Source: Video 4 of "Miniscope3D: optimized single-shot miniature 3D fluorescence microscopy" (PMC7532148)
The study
The authors build a miniature one-photon fluorescence microscope in which a mask of many tiny lenses turns a 3D sample into one 2D camera image. A computer then estimates the 3D volume from each image, assuming sparse 3D intensity gradients. They test it on resolution targets, beads, mouse brain slices and live tardigrades.

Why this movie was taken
It is one of several recordings of live, freely swimming tardigrades (species not stated) stained with SYBR green, a green-fluorescent nucleic-acid dye. In the opening layout, left is the raw camera image (grey), in which overlapping copies of the sample are expected; right is the reconstruction in a white wireframe box, where black-purple-orange-yellow appears to code fluorescence intensity (no colour key). The last frame instead has two boxed views of the reconstruction from different angles, so changes of viewpoint must be separated from animal movement. Recordings were made at up to 40 frames per second; this movie's rate is not stated. No clock or scale bar is visible in the frames supplied.

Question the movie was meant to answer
What can be seen of the animal's form, position and movement in the reconstructed volume over time?

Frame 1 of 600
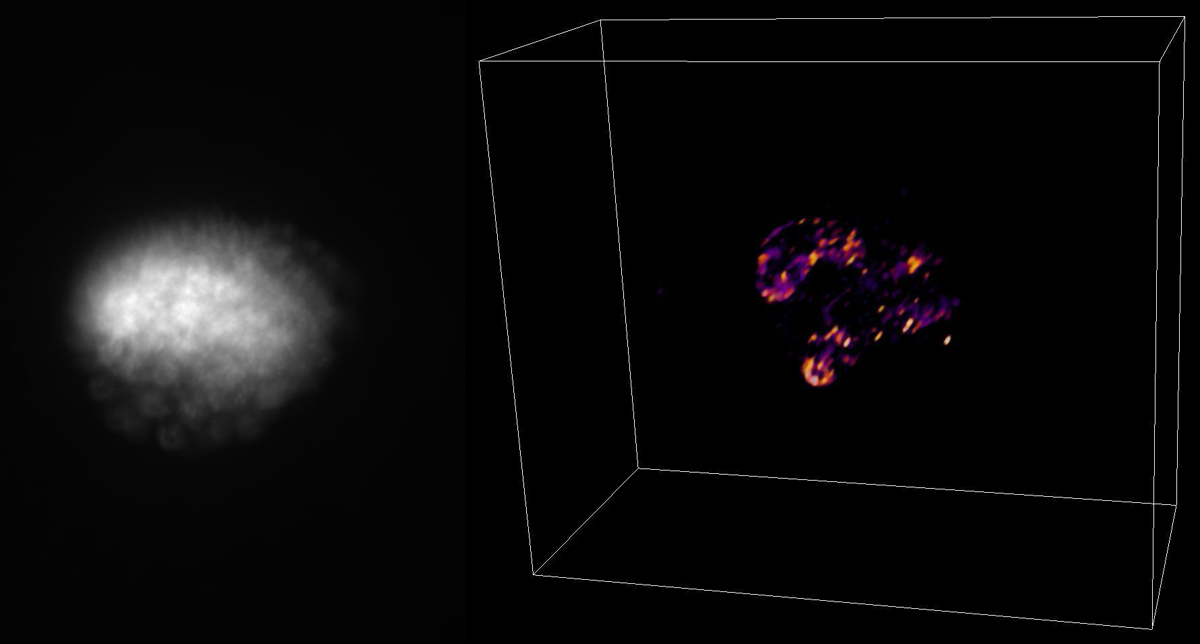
A tardigrade is a sub-millimetre animal of roughly a thousand cells, with a head, a trunk and four pairs of stubby clawed legs. It has no skeleton. Pressurised body-cavity fluid holds the flexible cuticle taut, and single-cell muscles running between cuticle attachment points pull against that pressure to bend the trunk and swing the legs. Storage cells float in the cavity and are pushed about as the animal bends. SYBR green binds nucleic acids, so nuclei, and probably some RNA-rich cytoplasm or gut contents, act as landmarks. The experiment tests whether these can be followed in depth while the animal moves freely.

Here the animal appears bent rather than stretched out: its stained spots form a broad rounded lobe, a smaller, strongly stained lobe and a more scattered region joining them around a nearly signal-free gap. The lobes could be a body end and a leg, or two parts of a curled trunk; I cannot yet tell head from rear or count legs. Many spots are nucleus-like, but the sparse reconstruction can break up diffuse staining, so dark areas need not lack cells. The raw image overlaps many copies of the animal, so its oval outline is not the body. One frame cannot show whether the muscles are actively bending it.

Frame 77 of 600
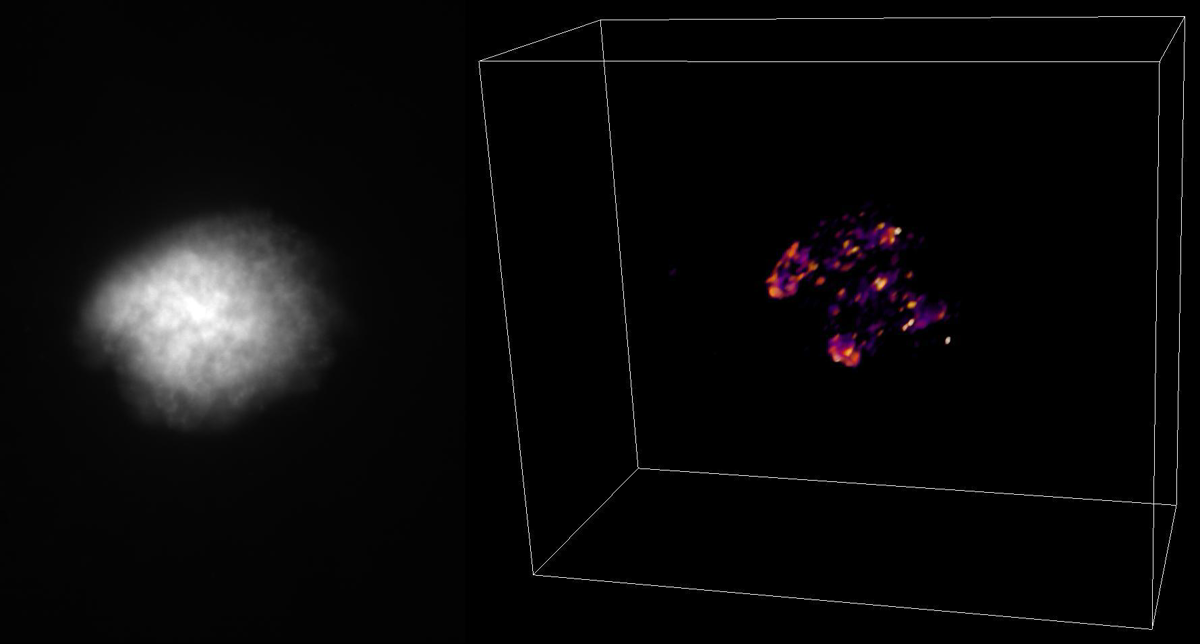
The tardigrade is changing posture, not just drifting: its two lobes move relative to each other and to the scattered region beside them, while the box stays fixed, so the viewpoint has not changed. The small lobe reaches outward until about frame 17, is pulled back by frame 20, then between frames 30 and 37 is drawn inward until it nearly meets the tip of the broad lobe. It snaps back out by frame 39, smearing in between at frame 38, then shifts sideways and largely settles after about frame 52. The broad lobe becomes a narrower arc with a compact, strongly stained tip, leaving an open cleft between the lobes. The raw image agrees: its lower bulge shrinks by frame 37, returns by frame 39 and later gains a matching notch.

Muscle shortening probably pulls the lobe inward slowly; the outward snap could be opposing muscles, fluid pressure re-extending the wall once those muscles relax, or both. Some of the arc's narrowing could instead be the body rolling. One bright spot beside the scattered region hardly moves; it could mark a gripping point or stuck debris. The stained spots rearrange too much to follow single nuclei, and I still cannot tell leg from body end.

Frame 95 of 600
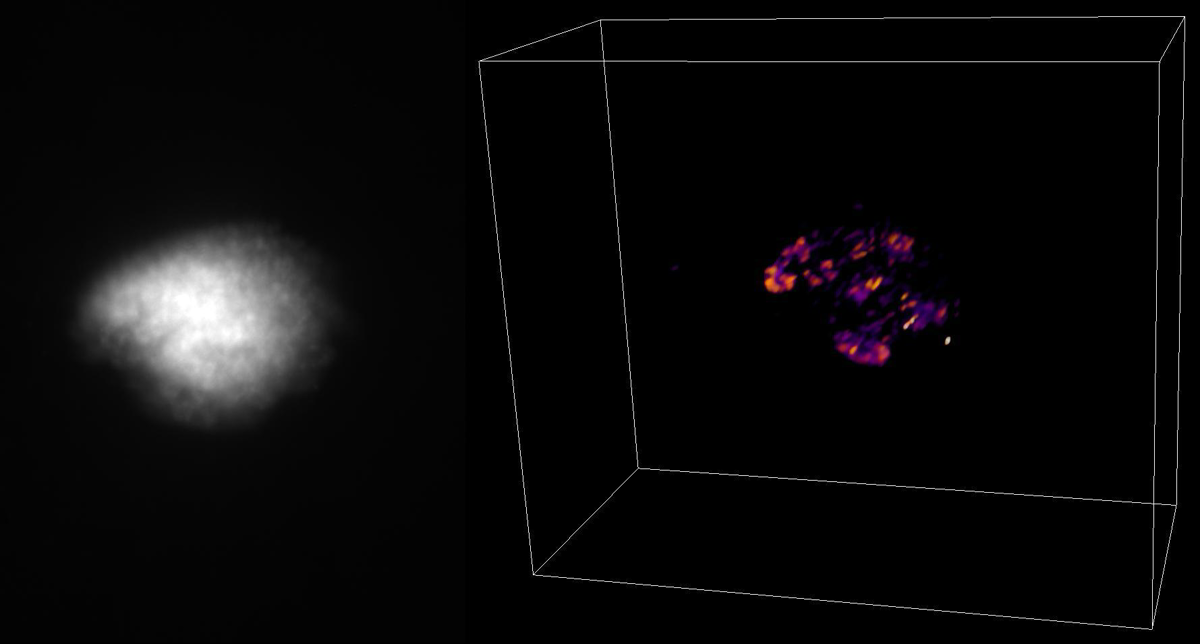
The tardigrade mostly holds its bent posture, then begins a new movement. Through about frame 83 the lobes barely change. From about frame 86 the small lobe starts to broaden, and between frames 92 and 95 it quickly becomes a wider, flatter patch, extended toward the scattered region, and loses its brightest spots. In the same step the upper flank of the arc sinks inward, while its stained tip becomes compact and shifts slightly outward. The upper edge of the raw image also drops, so this is not just reconstruction flicker.

Because both lobes change together, a trunk bend or partial roll seems likelier than one leg moving alone, probably driven by uneven shortening of body-wall muscles. The dimming may mean that stained cells turned or moved in depth, not that they lost dye.

The isolated bright spot and a nearby streak stay put throughout. This fits an anchored region about which the rest of the body moves, but stuck debris remains possible.

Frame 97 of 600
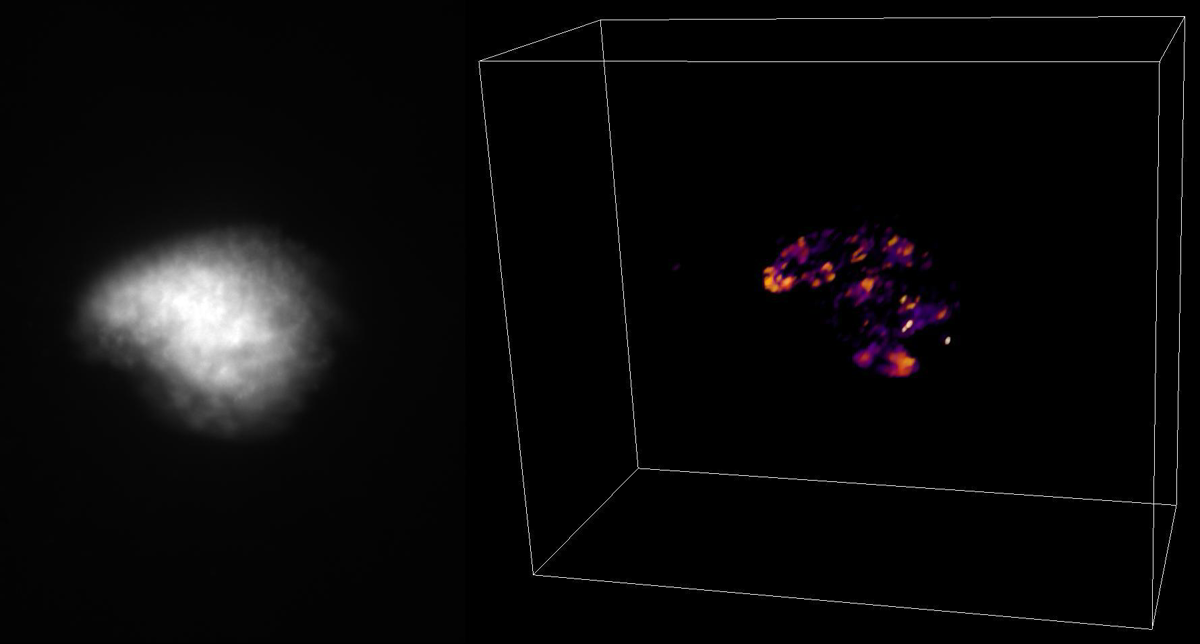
The tardigrade swings its small lobe outward, away from the arc's tip, widening the cleft between them. The lobe shifts in both steps and separates into a weaker patch and a strongly stained one. The raw image agrees: its lower edge extends and its notch deepens. The arc's tip barely moves, so this phase is more local than the coordinated change before it, which weakens my preference for a whole-body roll. A leg or body end swinging about its base now fits at least as well, probably through muscle shortening on one side while body-fluid pressure keeps the part extended. The two patches could be paired legs, or one region divided by the sparse reconstruction.

The lobe's signal recovers within two frames, supporting the earlier view that its dimming reflected turning or depth rather than dye loss. The isolated spot stays fixed and the nearby streak only becomes more compact, so anchoring and stuck debris both remain possible.

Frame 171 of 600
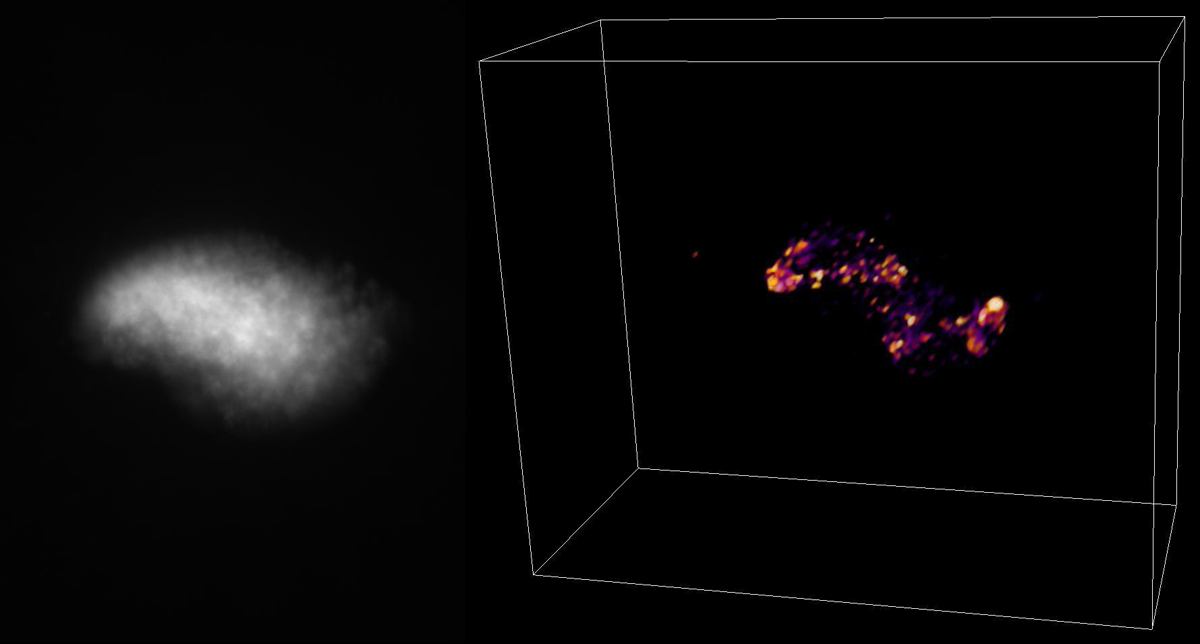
The tardigrade uncurls and then bends one half of its body the opposite way, turning a C-shaped posture into a shallow S. The small lobe finishes its outward swing by about frame 100, then stays almost still until about frame 116. It makes its largest shift between about frames 121 and 134, creeps on, and turns upward, faster in the last few frames before frame 171. The scattered region follows it, while the arc's tip hardly moves. The raw image also lengthens and loses its lower bulge.

Because a long stretch of body moves with the lobe, it now looks more like a body end, perhaps with legs, than a single leg. Muscles on the formerly outer side of the bend probably shorten as those opposite relax, with body-fluid pressure keeping the trunk extended. Some rotation in depth could contribute.

The isolated spot dims from about frame 103 as the lobe comes alongside, flickers and is gone by about frame 129. The lobe then sweeps across its former position, which weakens my suggestion that it marked an anchor, although the flicker may partly be reconstruction losing a small spot beside a bright one. The still arc is a better candidate for the held part, though no grip is visible.

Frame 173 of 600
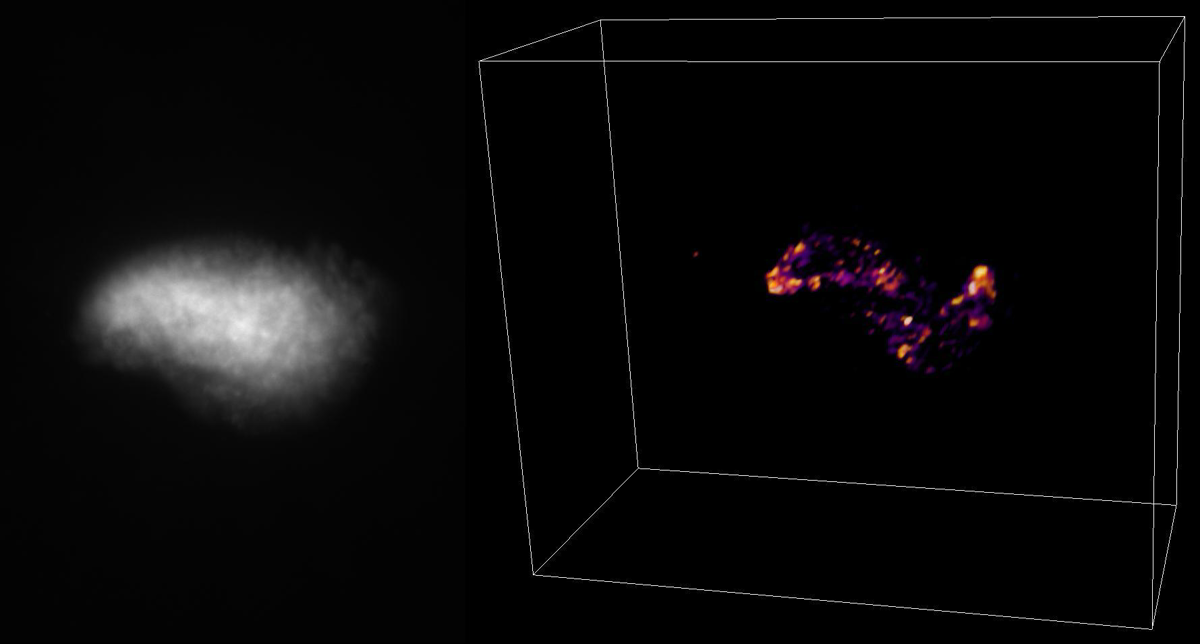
The tardigrade quickly tightens the reverse bend, curling its mobile end upward and inward until the S becomes deeper. The small lobe rises over both steps and moves closer to the middle of the body, while the arc's tip stays put and the scattered region shifts only slightly. The upper edge of the raw image rises on the same side and its far end draws in, supporting a real movement.

Bending is therefore concentrated between the scattered region and the lobe. Local muscles on the inside of this curve probably shorten, with the still half providing a base, although tilting in depth could contribute.

The lobe dims and smears at frame 172, then largely sharpens again by frame 173, as expected if it moved during the exposure. Motion blur may therefore also explain its brief dimming around frame 95, which I had attributed only to turning or depth. Whether this end is head or rear remains unclear.

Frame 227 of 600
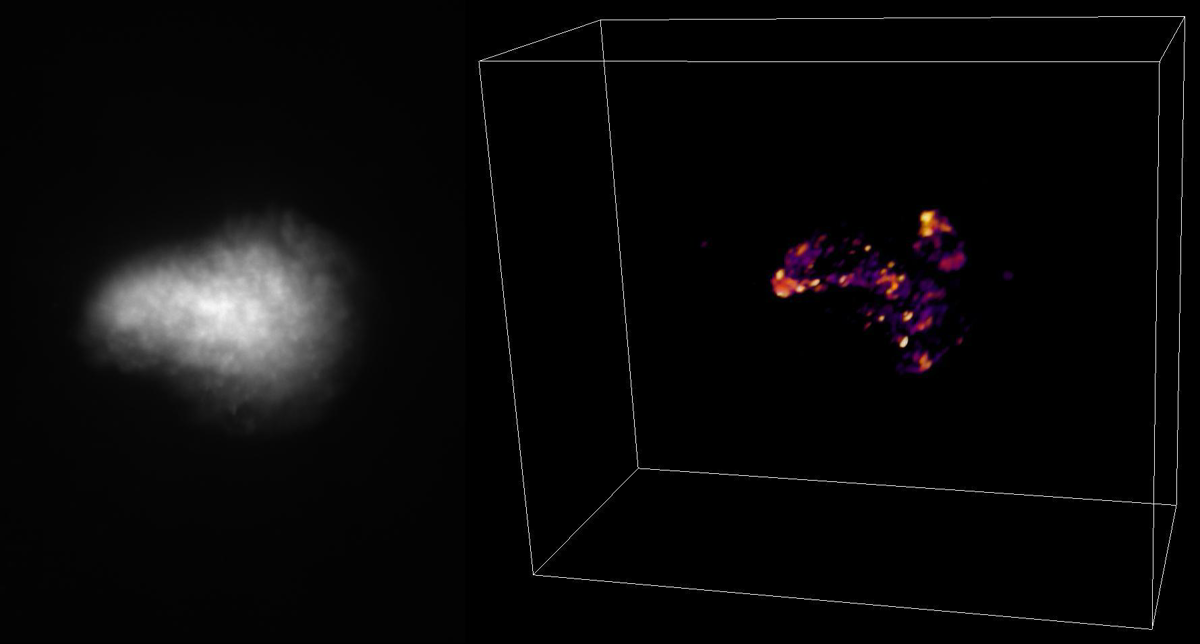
The tardigrade keeps deepening the reverse bend, now in quick steps separated by slow creeping and holds. Its mobile end stays nearly still to about frame 181, rises to about frame 188, with the fastest rise from about frame 185, pauses, then creeps upward through frame 218. At frames 220–222 it starts swinging faster toward the arc, so by frame 227 this half stands almost at right angles to the other. The raw image agrees: its far side draws in while its upper edge rises into a blunt shoulder. Muscles on the inside of the bend probably shorten in bursts against body-fluid pressure and hold tension between them, with the outer wall stretching.

The arc's tip shifts only slightly throughout, strengthening the idea that this half is held or braced, although no claw grip is visible.

The mobile end's two stained patches travel together, as expected of one body end, possibly with a leg. Below them, the scattered region's lowest part stays behind as a blunt projection. It could be the outside of the bend or a planted leg. The link to the mobile end looks weak at frame 227, probably from tilting in depth or blur during the faster swing, since the patches also dim.

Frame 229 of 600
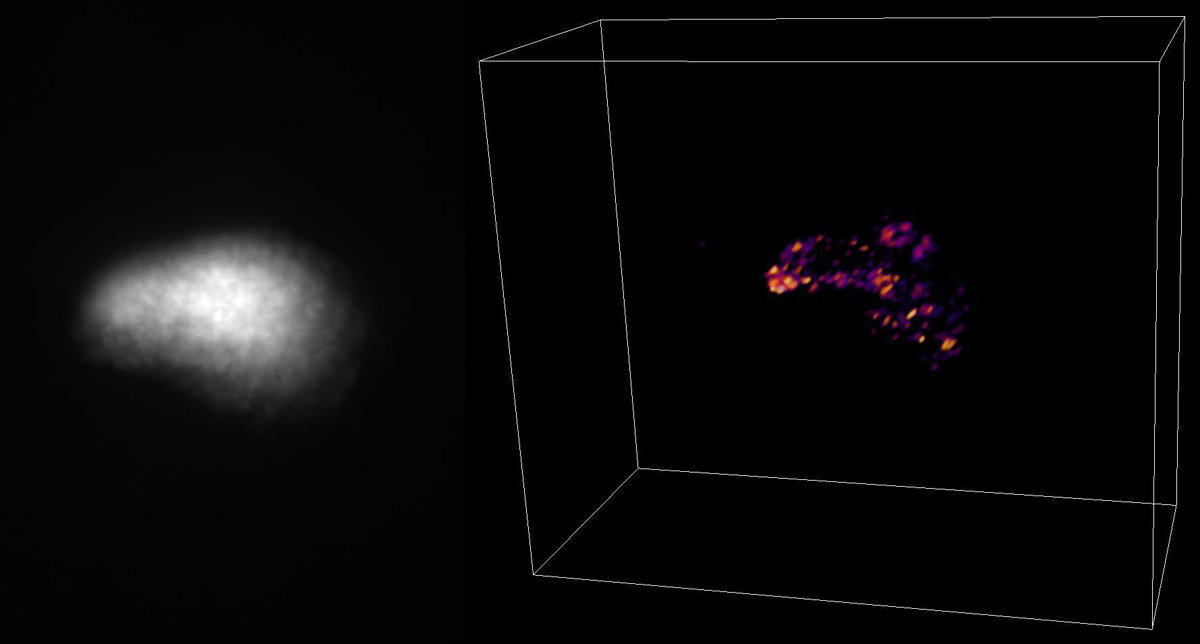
The tardigrade snaps its mobile end further over toward the arc, while the blunt projection on the other side of the bend swings outward and upward, the opposite way. The raw image agrees: its upper shoulder flattens and its lower bulge shifts outward. These opposed movements suggest that this half pivots about the middle of the scattered region, probably as muscles on the inside of the curve shorten, although a leg swinging separately is possible. Because the projection moves, my suggestion that it was a planted leg is weakened, unless a grip was just released.

The arc's tip recoils slightly outward, away from the incoming mobile end, by about 5% of the animal's visible width, and the raw image's edge moves out on the same side. This half still acts as the base, but it gives under the snap, as expected of a braced or loosely held end rather than a rigid anchor. At frame 228 the mobile end and projection both dim and smear while the arc stays bright, as expected of blur confined to moving parts. By frame 229 the projection is bright again, but the mobile end stays dim and its outer patch forms a ring around a weakly stained centre. It has probably also turned or tilted in depth; the ring alone does not identify a mouth or other organ.

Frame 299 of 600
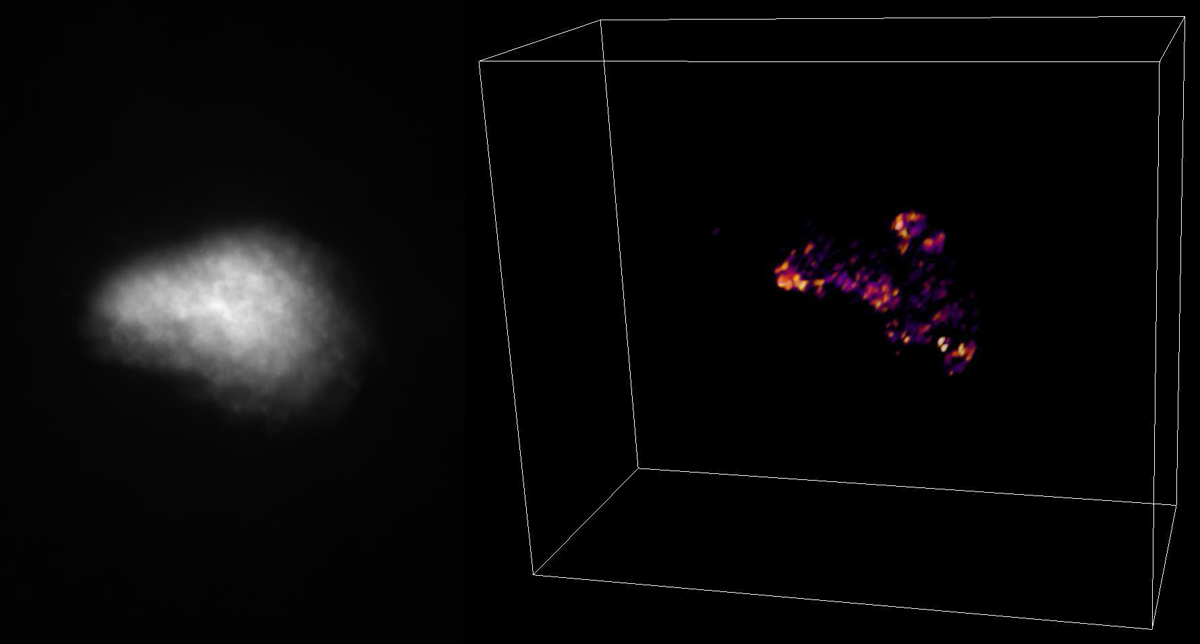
The tardigrade keeps its tight reverse bend, then partly opens it. The mobile end regains its signal over about a dozen frames and moves slightly closer to the arc, where it appears parked in this view until frame 276. Because it stayed dim for many frames while barely moving, tilt is a better explanation than blur. Between about frames 278 and 281 it swings back outward, away from the arc. Muscles inside the bend probably relax as those opposite shorten and body-fluid pressure helps re-extend the wall.

The arc half moves too. Between frames 231 and 235 its tip drops back from its recoil, by nearly a tenth of the animal's visible width, while its hollow loop reopens. That loop flattens into a narrow slanting band by frame 299 as its upper flank sinks, and the raw image tapers on that side. The "still" half is better seen as braced near its tip but flexible, perhaps bending or rolling about its long axis.

The projection's tip now hardly moves while the mobile end swings, which again makes a planted leg possible, though no claw is visible. The outer patch looks ring-like again from frame 287, hinting at real anatomy rather than a one-off reconstruction effect.

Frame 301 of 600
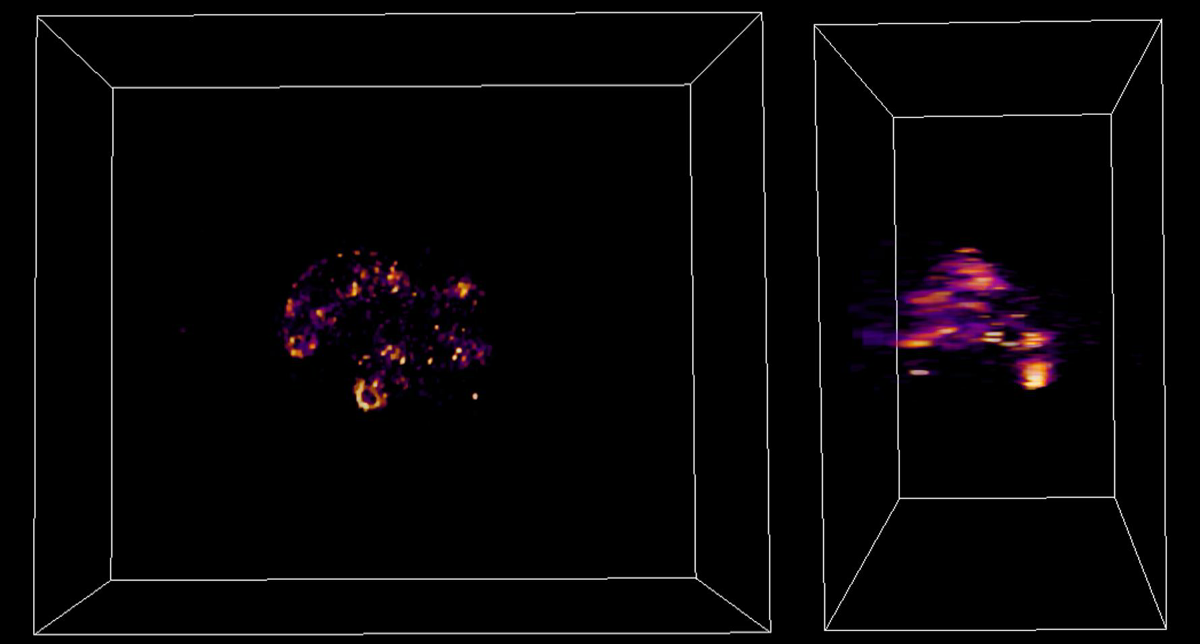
The tardigrade does not visibly change between frames 299 and 300. The different form at frame 301 comes with a cut to two new views, so it should not be read as a jump in posture. The animal is again C-shaped, with a broad arc, a small strongly stained lobe and an isolated spot, much like the opening posture, so the same recording is probably being replayed from other angles.

The flatter view separates the parts better. Spots line the arc's outer margin, possibly nuclei of the epidermis beneath the cuticle. The small lobe ends in a clear ring around a weakly stained centre, which strengthens the case for real anatomy: perhaps cells around a mouth or gut opening, or a leg tip seen end-on.

The side view shows the body occupying considerable depth, although the sideways streaks probably reflect poorer depth resolution rather than elongated cells. The isolated spot lies far from the ringed lobe in depth, so it is unlikely to be part of it; debris remains plausible.

